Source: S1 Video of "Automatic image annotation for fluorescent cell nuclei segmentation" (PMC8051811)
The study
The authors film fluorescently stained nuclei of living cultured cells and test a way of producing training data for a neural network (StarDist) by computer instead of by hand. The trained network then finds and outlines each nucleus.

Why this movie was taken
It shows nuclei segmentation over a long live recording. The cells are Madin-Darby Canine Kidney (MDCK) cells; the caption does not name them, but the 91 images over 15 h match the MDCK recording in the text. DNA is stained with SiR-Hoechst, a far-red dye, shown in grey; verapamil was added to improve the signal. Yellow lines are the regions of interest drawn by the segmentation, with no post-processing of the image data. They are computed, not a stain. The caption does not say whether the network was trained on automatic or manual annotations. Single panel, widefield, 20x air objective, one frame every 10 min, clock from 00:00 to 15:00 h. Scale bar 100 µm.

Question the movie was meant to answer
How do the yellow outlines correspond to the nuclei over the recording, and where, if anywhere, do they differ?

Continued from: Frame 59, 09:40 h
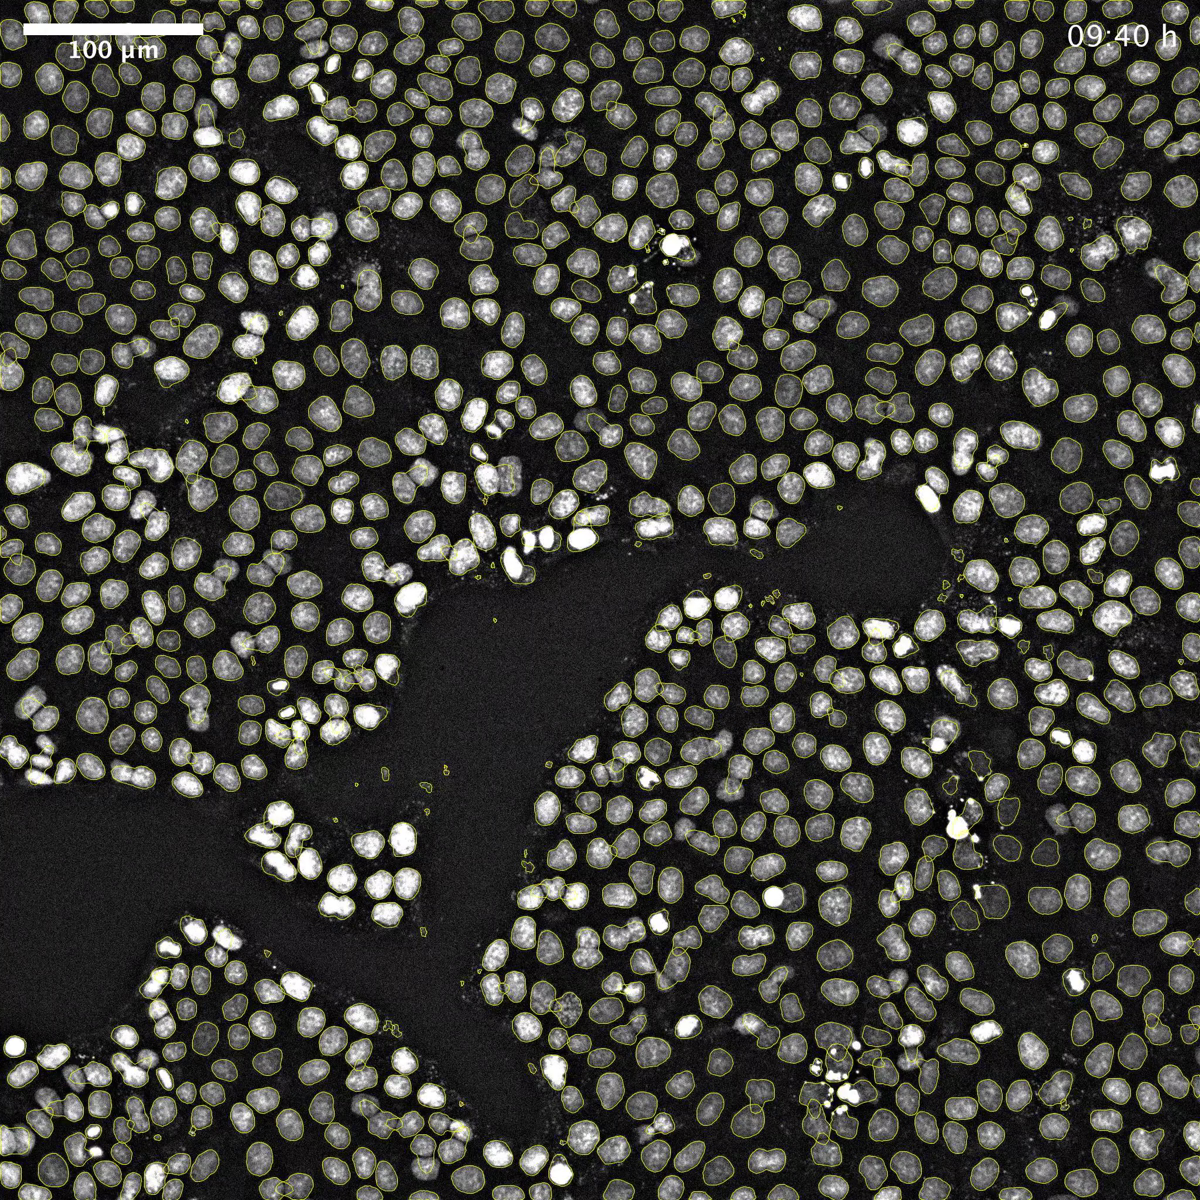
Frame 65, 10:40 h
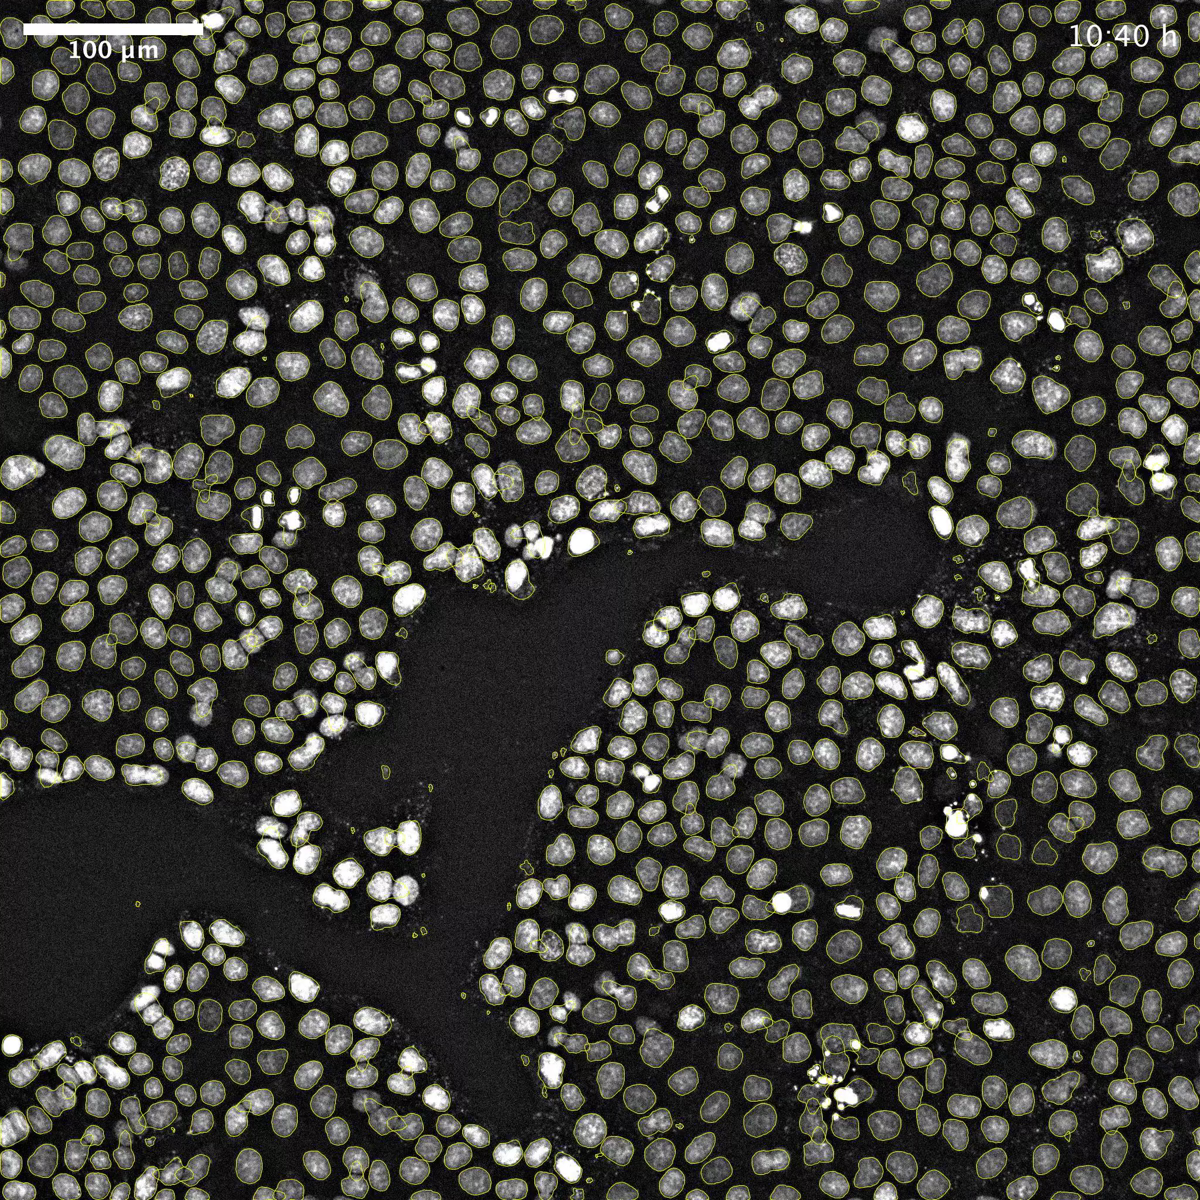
The epithelium finishes closing the left and upper-left gaps, where no empty space wider than the usual distance between nuclei remains at 10:40. Neighbouring cells in the upper-left tissue are dividing almost in step. Two adjacent interior nuclei become speckled by 09:50, form two plates by 10:10, and are four chromatin bodies by 10:30, one splitting about a frame before the other. Farther left, three neighbours condense from about 10:20: by 10:40 one has separated its chromatids, one is a plate and one is still an irregular figure. Sister cells have similar cycle lengths in many cell types (PMC7018508), so these may be sisters or close relatives from earlier divisions, although chance is possible without lineage tracking.

In the upper island, the rounded bright body vanishes between 09:40 and 09:50, leaving small fragments. This is too abrupt for gradual digestion, so the dead remnant probably detached from the epithelium and floated away. The pyknotic body and fragments in the lower island remain.

The interior quartet carries separate outlines by 10:40, but some plates were enclosed with a dark rim, and the leftover fragments still attract tiny contours. The central and large lower-left gaps change little, so closure has not reached these wide spaces.

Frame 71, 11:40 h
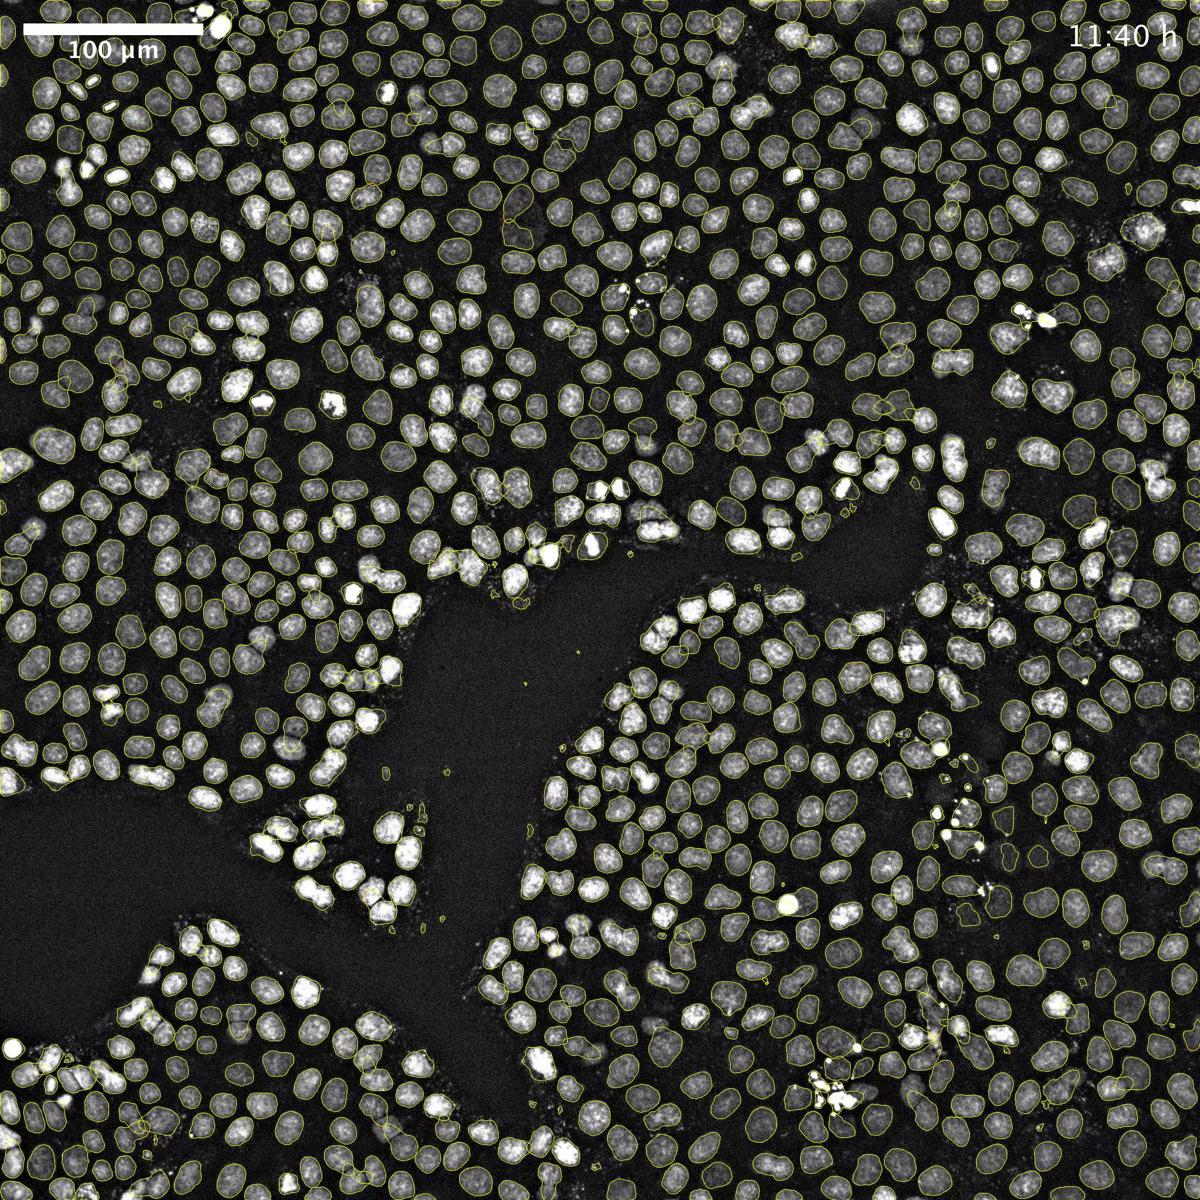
Cells in the left tissue keep dividing in local bursts, while the epithelium encroaches on the central gap's right lobe, which loses about a third of its area. The three neighbours that were condensing there at 10:40 have segregated one after another, a frame apart, giving six chromatin bodies by 11:00; most of the daughters have dimmed by 11:40. Below them, a nucleus speckled at 10:40 is condensed by 10:50, a plate at 11:00 and split by 11:10. Farther up, two nuclei speckled at 11:30 are compact, irregular figures at 11:40; one has a dark centre, suggesting a prometaphase chromosome ring seen along the spindle axis.

In the right part of the lower island, the largest clump of dead chromatin rounds up by 11:10 and is gone by 11:20, leaving small fragments. Extrusion or detachment fits this abrupt loss better than digestion. The persistent round body remains, as do the fragments elsewhere in that island.

Along the right lobe's upper-left edge, nuclei advance, probably by collective crawling helped by crowding. The small cell cluster and the left island also close in on the pocket between them, while the wider gap changes little. The six daughters carry separate outlines, but dead fragments still attract many small ones.

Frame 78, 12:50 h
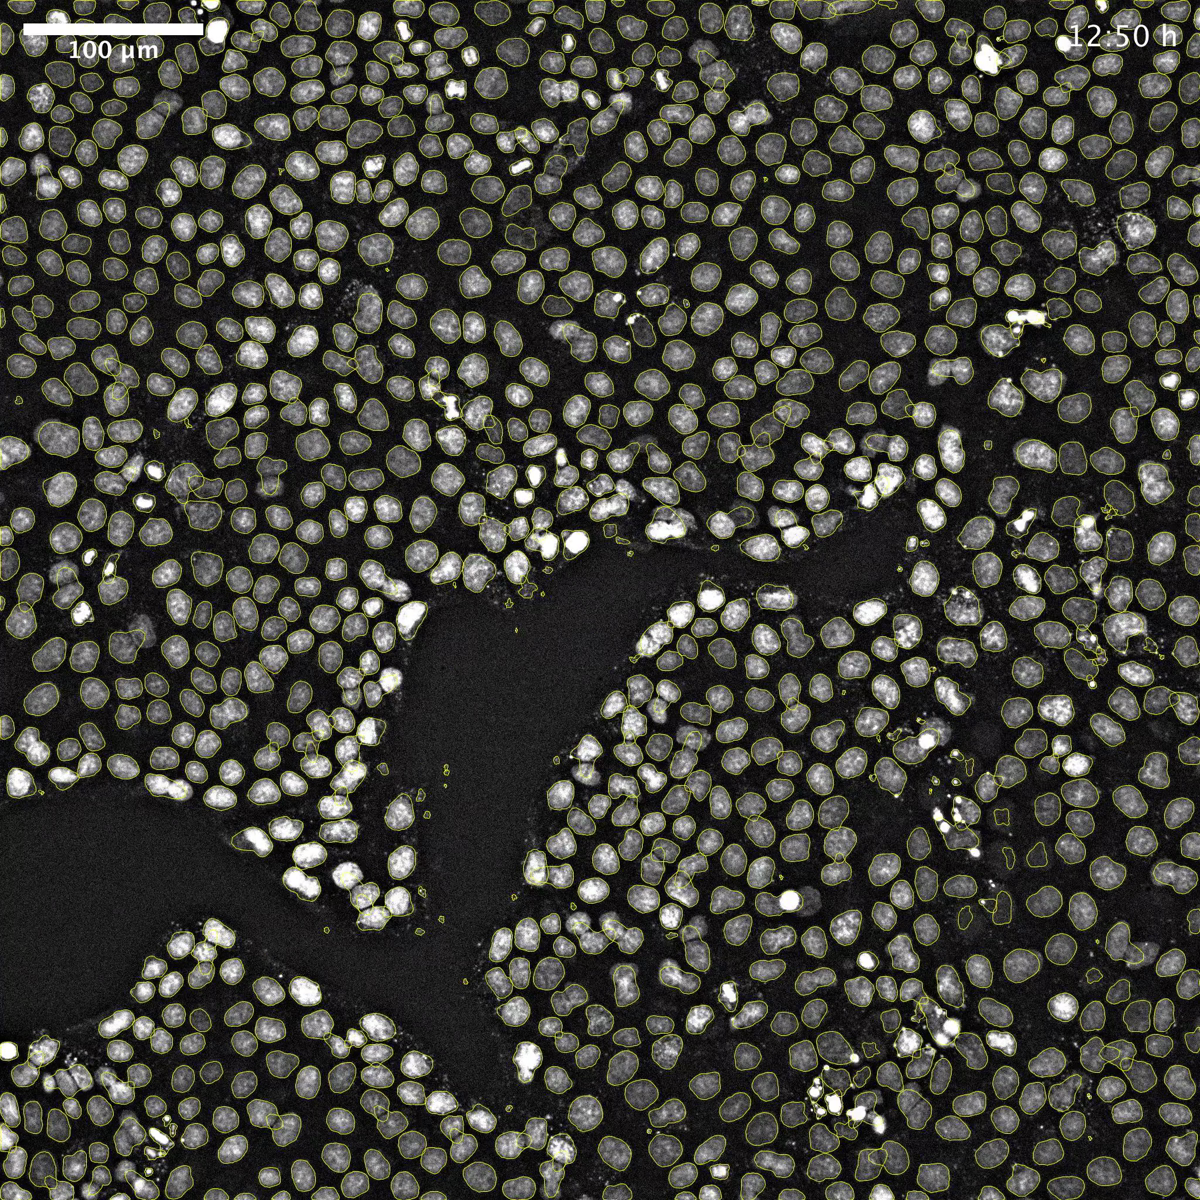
The small cell cluster joins the left island: the pocket between them, still open at 11:40, has narrowed to about the normal spacing of nuclei by 12:50, so two separate groups of cells now form one sheet. Neighbouring cells keep dividing in near-synchrony. The two irregular figures in the left tissue form plates by 11:50 and both split by 12:00, which supports reading them as prometaphase. Their daughters are decondensed ovals by 12:50. Just above the central gap, two more neighbours are condensed at 12:20 and give four bodies by 12:40. These local bursts could reflect shared ancestry or similar crowding.

On that gap's upper edge, a condensed nucleus stays compact and bright from 11:40 to 12:50 without clearly splitting, so it may be stalled in mitosis or dying. Near the top right, another nucleus is in bright fragments by 12:10 and a tighter clump by 12:50, probably apoptotic chromatin gathering. The lower island's round body persists.

The central gap's right lobe narrows further as its rims approach, while the wider spaces barely change.

Most new daughters gain separate outlines, but outlines around several plates include a dark rim, and apoptotic fragments and overlaps remain unreliable.

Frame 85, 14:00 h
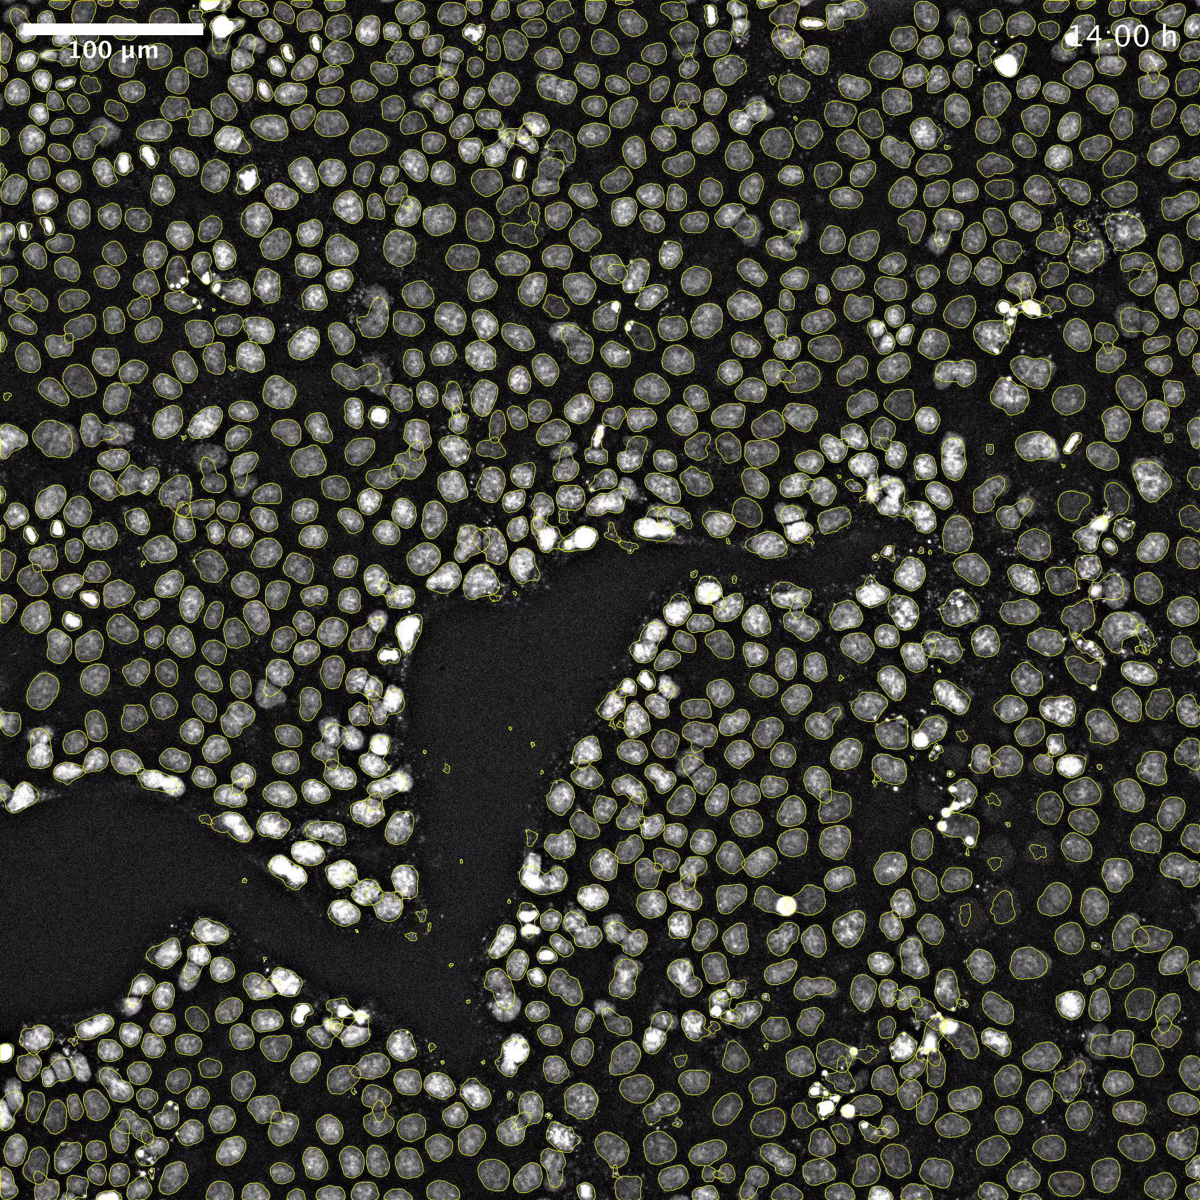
Neighbouring cells in the left tissue divide again but differ in how long they hold their condensed chromosomes. One compact at 12:50 keeps a bar-like figure through 13:40 and splits only by 13:50, whereas another condensed at 13:10 has split by 13:30. In the left part of the upper island, a third cell has held a narrow, edge-on plate from 12:50 and has still not split at 14:00. These delays probably reflect the spindle checkpoint waiting for every chromosome to attach. In the upper island's right half, four bright bodies are clustered by 13:50 and dimmer at 14:00, probably daughters of two neighbours.

Death continues too. Fragments in the upper-left tissue, first seen as two specks at 13:10, are a distinct group by 13:40, probably apoptotic, while the ragged clump near the top right rounds up. A very bright body shows over the lower island at 13:10 and farther right at 13:20, then vanishes, as a floating dead cell would.

The central gap's right lobe loses about half its remaining area; the wide spaces shrink only slightly. The lower island's round body persists.

Separated daughters mostly carry individual outlines, but the new fragments receive several small ones.

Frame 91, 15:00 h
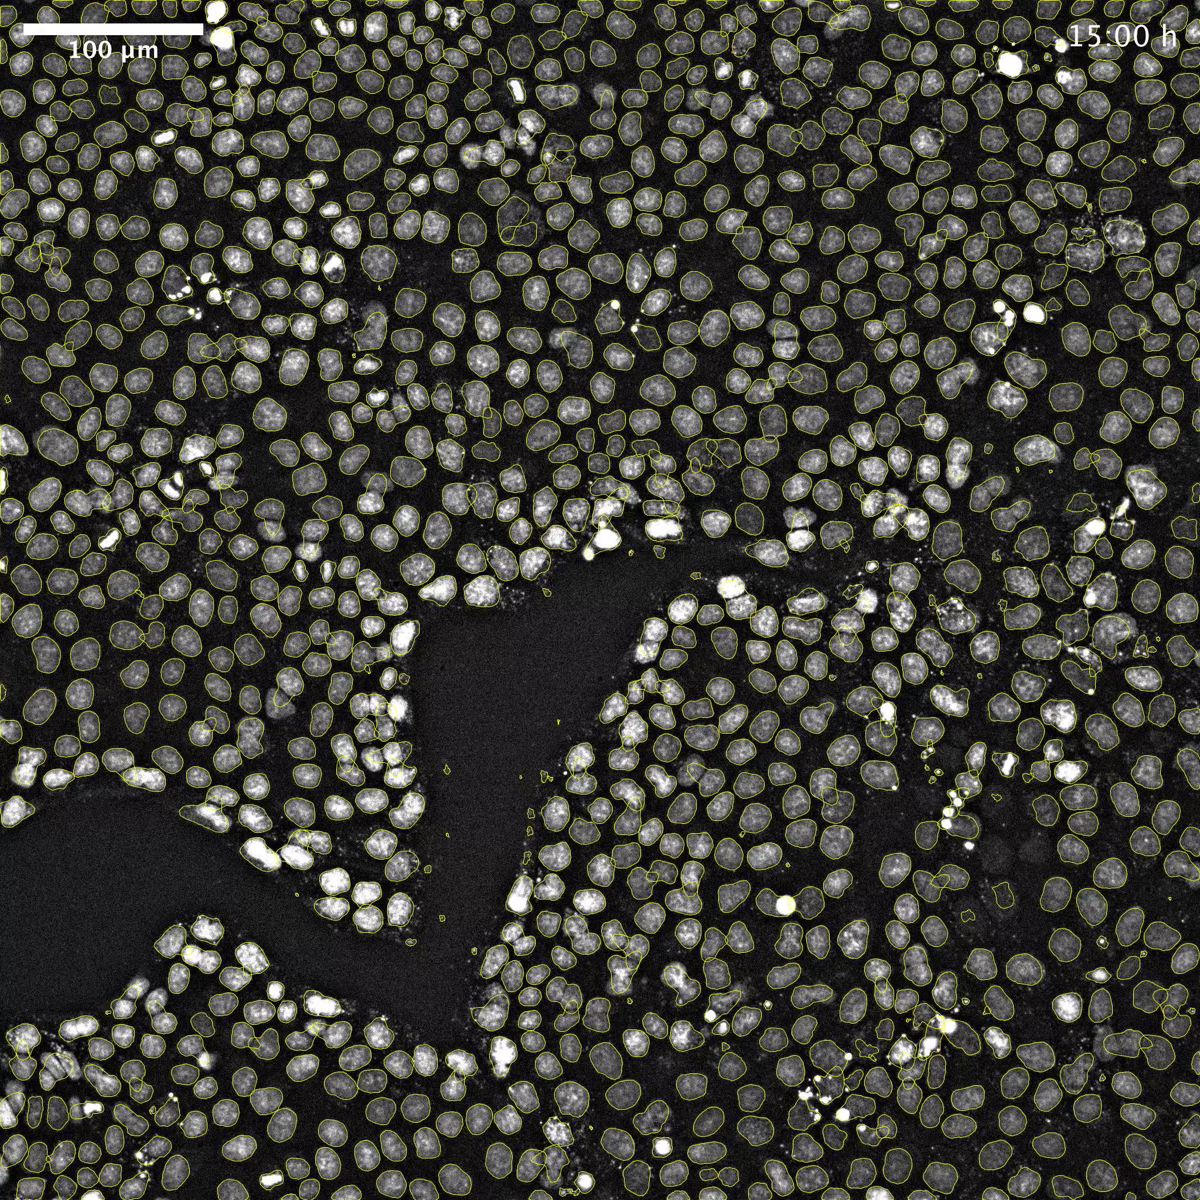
The epithelium has nearly sealed the central gap's right lobe, whose opposing rims are now separated by only a thin strip. Nuclei along the wider spaces move less, so local convergence, probably by crawling, is closing the narrow end first.

Division continues at free edges and inside the tissue. On the central gap's left rim, a plate at 14:10 is becoming two bodies at 14:20, clearly apart by 14:30. In the left part of the upper island, the cell that had held its plate since 12:50 keeps it through 14:30 and splits by 14:40; two bodies are moving apart at 14:50. It held metaphase for about 100 minutes and still segregated, so it was delayed rather than permanently arrested, as the spindle checkpoint allows. In the left tissue, bright daughters present at 14:00 have dimmed into ovals, while another local burst of condensed figures from about 14:40 includes two parallel plates at 15:00, as in anaphase.

The lower island's round body persists unsplit, further supporting pyknosis. Outlines finish as they began: reliable for most separate interphase nuclei and separated daughters, but unreliable for overlaps, apoptotic fragments and gap debris. A large dim nucleus in the upper tissue is crossed by several contours.

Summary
MDCK cells form cohesive epithelial islands that spread, divide and lose damaged cells. SiR-Hoechst shows only their DNA, so migration, junctions and extrusion must be inferred. From 00:00 to 15:00 the nuclei in the field increase by about 40% (roughly 770 to 1,100 by segmenting the DNA signal) and the open space falls by about two thirds, through repeated divisions and slow movement of rim cells. Small gaps close first: those at the upper right and at the lower island's lower-right edge are almost closed by about 06:10, the left and upper-left gaps close by 10:40, the small cell cluster joins the left island by about 12:50, and the central gap's right lobe is nearly sealed at 15:00. The main part of the central gap narrows by about two fifths but stays open, and the lower-left gap hardly changes, so closure proceeds first where opposing rims are close.

Division is asynchronous across the culture. Condensed chromosomes often segregate within 20–40 min, as in the interior of the upper island at 04:50–05:20, but one cell held its plate from 12:50 to 14:30 before splitting. Both unusually large nuclei divided (03:00–03:50 and 06:20–07:20), with plates nearly twice the usual size and big daughters, so they were probably polyploid but still cycling. Daughter nuclei decondense within roughly an hour. Death, probably apoptotic, runs alongside: fragments appear by 04:20, 06:50, 08:10 and 13:40, and many sites carry dead chromatin at 15:00.

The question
Partly answered. Most separate interphase nuclei, bright or dim, carry one close outline from 00:00 to 15:00, and separated daughters usually gain their own, as at 10:40. Agreement fails where nuclei overlap (00:00, 15:00), on very large nuclei, whose outlines leave a crescent of chromatin outside (00:00–06:10), on apoptotic fragments (04:20, 07:50, 15:00) and on gap debris. Some condensed chromosomes are enclosed with a dark rim (06:10, 12:50), and segregating daughters may share a contour (06:10, 08:40). A few very faint nuclei in the right part of the lower island appear unoutlined at 15:00. The movie has no manual reference, so it cannot give an error rate or show whether accuracy declines, and outlines are not linked as tracks.

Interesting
First, neighbours often divide within a frame or two of each other (10:10–11:00, 11:50–12:00, 12:20–12:40). Among 225 divisions detected automatically, pairs 16–28 µm apart split within one frame of each other about twice as often as when division times were shuffled (13 pairs against 6), and the excess disappears at larger distances. The numbers are small and detection is incomplete. They may be sisters, whose cycle lengths are similar in many cell types (PMC7018508), or share local conditions. Lineage tracking with a FUCCI reporter would separate these.

Second, one bright round body persists in the lower island from 00:50 to 15:00 without splitting, while other dead chromatin vanishes within a frame. It arrived between two frames over intact nuclei, and bright spheres elsewhere drift through the gaps, so it is probably a dead cell that landed and stuck or was engulfed; mitotic arrest is less likely. Caspase and phospho-histone H3 labels with a membrane marker would distinguish these.

Third, dead chromatin is more widespread at 15:00 than at 00:00, and some of it lingers for hours. Accumulation is fairly certain, but a rising death rate is not. Crowding, dye, verapamil or light could contribute: in human cell lines SiR-Hoechst has caused DNA damage responses and G2 arrest (PMC5962532) and, with imaging light, severe anaphase bridges (PMC10509460). Varying dose and illumination separately, with unstained controls and an endpoint caspase stain, would test this.

